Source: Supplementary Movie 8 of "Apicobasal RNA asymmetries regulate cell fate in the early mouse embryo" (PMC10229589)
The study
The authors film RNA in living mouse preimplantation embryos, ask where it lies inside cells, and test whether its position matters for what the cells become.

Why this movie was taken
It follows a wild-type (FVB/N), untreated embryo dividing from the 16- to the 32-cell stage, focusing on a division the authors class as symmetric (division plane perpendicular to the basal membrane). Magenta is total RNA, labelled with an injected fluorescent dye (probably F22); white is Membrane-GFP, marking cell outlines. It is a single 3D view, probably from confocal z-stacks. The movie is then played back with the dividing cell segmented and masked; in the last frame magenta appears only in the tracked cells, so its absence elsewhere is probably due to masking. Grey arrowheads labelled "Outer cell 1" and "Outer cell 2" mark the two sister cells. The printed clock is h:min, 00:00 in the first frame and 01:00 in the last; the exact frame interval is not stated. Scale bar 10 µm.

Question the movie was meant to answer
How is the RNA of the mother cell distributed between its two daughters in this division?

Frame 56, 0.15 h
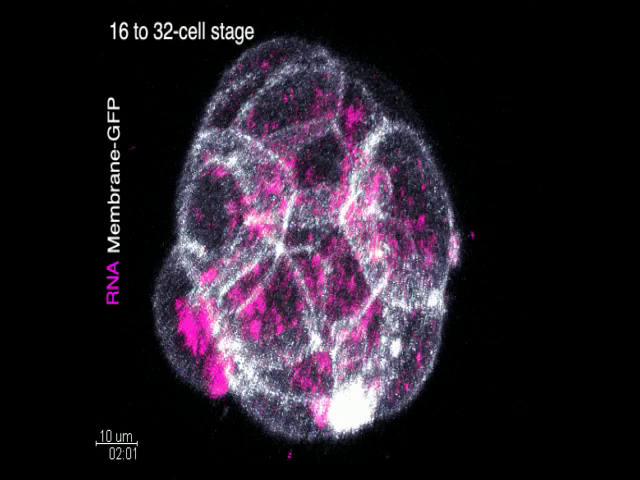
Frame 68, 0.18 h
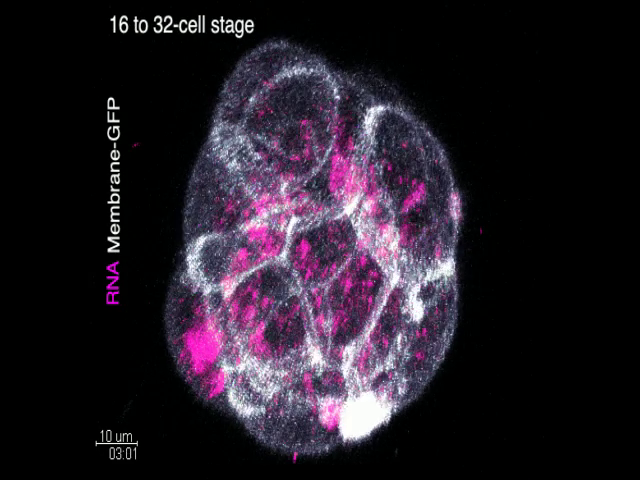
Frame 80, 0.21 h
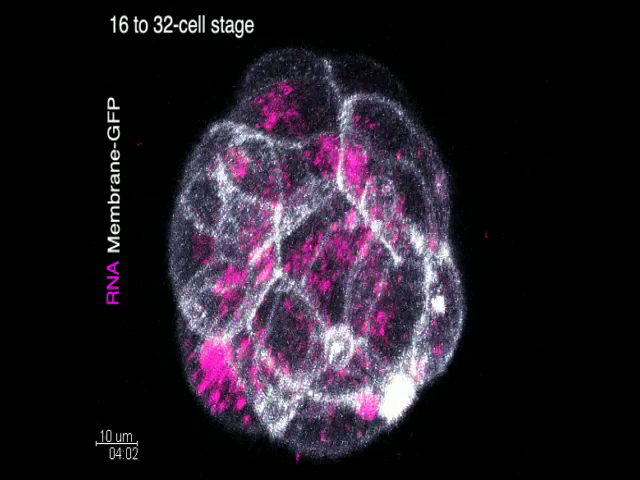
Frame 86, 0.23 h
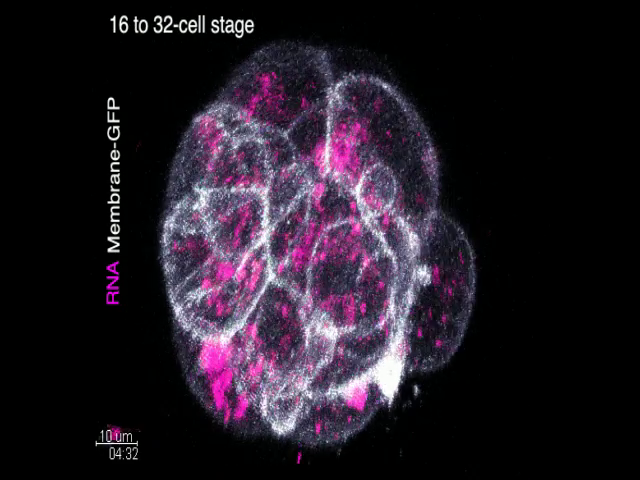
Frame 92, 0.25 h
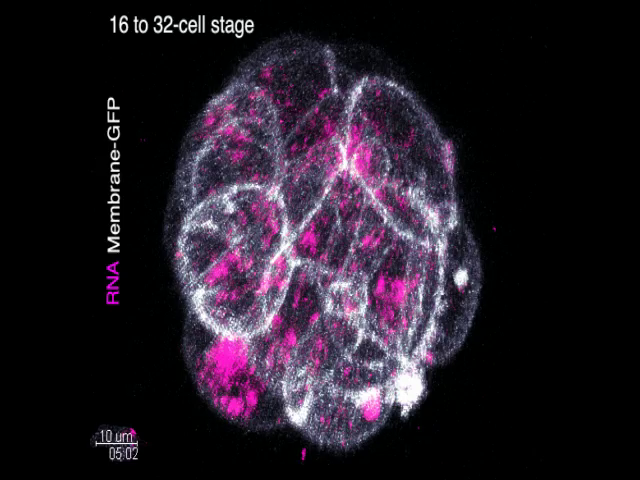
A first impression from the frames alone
A compact RNA-dense body moves independently of the cell credited with 'basal RNA'. The frames show a smooth, compact RNA body of roughly 8 by 11 µm (08:04). It can be linked back to the RNA-rich marginal body present at 00:00. It seems to move along the margin, merges in projection with the dense RNA of the protruding cell around 02:01-04:32, and separates again as a round mass by about 05:32. It then shifts roughly 20-25 µm in projection toward the embryo centre by 10:05, while the granular RNA of the protruding cell stays behind. The earlier notes read the combined mass as that cell's basal cluster. Inference: at least part of it is a separate object, such as a polar body or a cell fragment sliding between or over cells, so the claimed basal enrichment in that cell is unsafe. The alternative is a true intracellular RNA mass carried by a moving cell. The link is least secure at 02:01-04:32, when the masses overlap.

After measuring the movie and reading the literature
RNA-bright blob drifts apart from neighbouring cell
In one filmed mouse embryo, a smooth RNA-bright sphere about 10 micrometres wide drifts about 20 micrometres away from the RNA-rich cell it overlapped, so it is probably not part of that cell; it may be a polar body or cell fragment, but that was not tested.

What could not be tested comes first. The movie is a projection without a DNA channel, so whether the sphere lies outside, between or inside cells is unknown. Its link to the marginal body at 00:00 is also unsafe: at 03:01 a small fragment lies 1.9 µm from the body's 02:01 position, and the round mass 7.9 µm away.

What is seen: in this one embryo, from 05:32 to 10:05, a compact RNA-bright sphere is distinct at 10 of 10 real time points. It is rounder and brighter than the granular RNA of the protruding cell. It moves 21 µm relative to the embryo outline, from 26 to 9 µm from its centre, while the granular RNA and a membrane ring move 6-7 µm. White debris and a second compact body move about 30 µm, so the sphere is not alone in shifting and some rolling may contribute.

What is inferred: the sphere is probably not part of the protruding cell, and is more likely than not a polar body or fragment. The early marginal body has almost no Membrane-GFP where it projects, at 3 of 3 times, as expected for a polar body pinched off before labelling. The late sphere has no clear GFP rim of its own (2 of 8 times above chance); that also fits an RNA cluster inside another cell, which stays the main rival. Texture does not separate sphere from granules, and its area grows, both against a simple single-object story.

Compact marginal RNA bodies occur in 3 of 3 other movies opened, some plainly outside the embryo in Movie 9. Separation from a cell's RNA occurs in 0 of 3.

The paper shows but does not discuss this. The sphere appears unlabelled in Fig. 7a and, rotated and up to 6 h 30 min, in Supplementary Fig. 5a. The figure's times of 11 and 24 min disagree with the movie and Supplementary Fig. 5a, which use 30-min steps. The authors' claim concerns another cell, measured in 3D; a neighbouring compact body is left out of their mask at 2 of 3 times, the third being inconclusive. So their conclusion is not undermined here; only the first reader's earlier 'basal cluster' reading is.

RNA in mouse second polar bodies and their survival for about three days are already known (PMC9337984). What remains is one shifting body of unproven identity, and a caution: check for polar bodies before calling a bright mass in a projection a basal cluster. The z-stacks would decide.

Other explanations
1. RNA cluster inside another, moving blastomere (about 30%). For: overlies cells with green about 60; no own GFP rim; basal clusters are the paper's subject. Against: smooth round outline for about 5 h, likeness to outside bodies in Movie 9.

2. RNA of the protruding cell, part moving and part staying (about 10%). For: masses inseparable at 02:01-05:02; growth in area. Against: ends 26 µm from the granular RNA at 09:04.

3. Rolling of the embryo, near and far objects shifting apart (contributor; about 15% as the full cause). For: debris and body B move 28 and 32 µm. Against: ring and granular RNA move 6-7 µm.

4. Early and late bodies are different objects (about 45%, the link only). For: 1.9 µm fragment at 03:01, larger late area. Against: similar axes at 00:00, 02:01 and 05:32 (46x29, 48x27, 45x30 px).

5. Display or repeated-frame artefact: excluded for the separation (10 of 10 real time points), not for intensity or area, which are affected by gain changes and saturation.

Rivals 1-3 overlap, so the figures are not additive.

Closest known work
PMC9337984 (opened in passages): the nearest paper opened. Mouse second polar body contains 28S/18S ribosomal RNA, may survive 3 days, and hardly exchanges gfp mRNA with the zygote. Same: an RNA-bearing body beside the early embryo. Differs: no F22 dye and, in passages read, no tracking at 16-32 cells. Left as new: only that one F22-bright body, of unproven identity, shifts about 20 µm at this stage.

Not opened, abstract openings only: PMC11989818 (human second polar bodies move and fragment); PMC8085119 (apoptotic cells in mouse blastocysts eliminated by neighbours); PMC8836137 (fragments in human embryos).

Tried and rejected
Repeated frames: holds exist but do not explain the separation.
Texture variation: does not discriminate; saturated.
GFP rim round the late sphere: not clear, 2 of 8 times above the 95th percentile; positive control ring detected.
Idea that compact bodies inflate the tracked-cell measurement: masked out at 2 of 3 times, third inconclusive.
Automatic debris tracking jumped to other structures; positions read by eye instead.
The 9 µm in a check was a coordinate error, replaced in a check.
2D planes of Supplementary Fig. 5a: the sphere could not be identified.

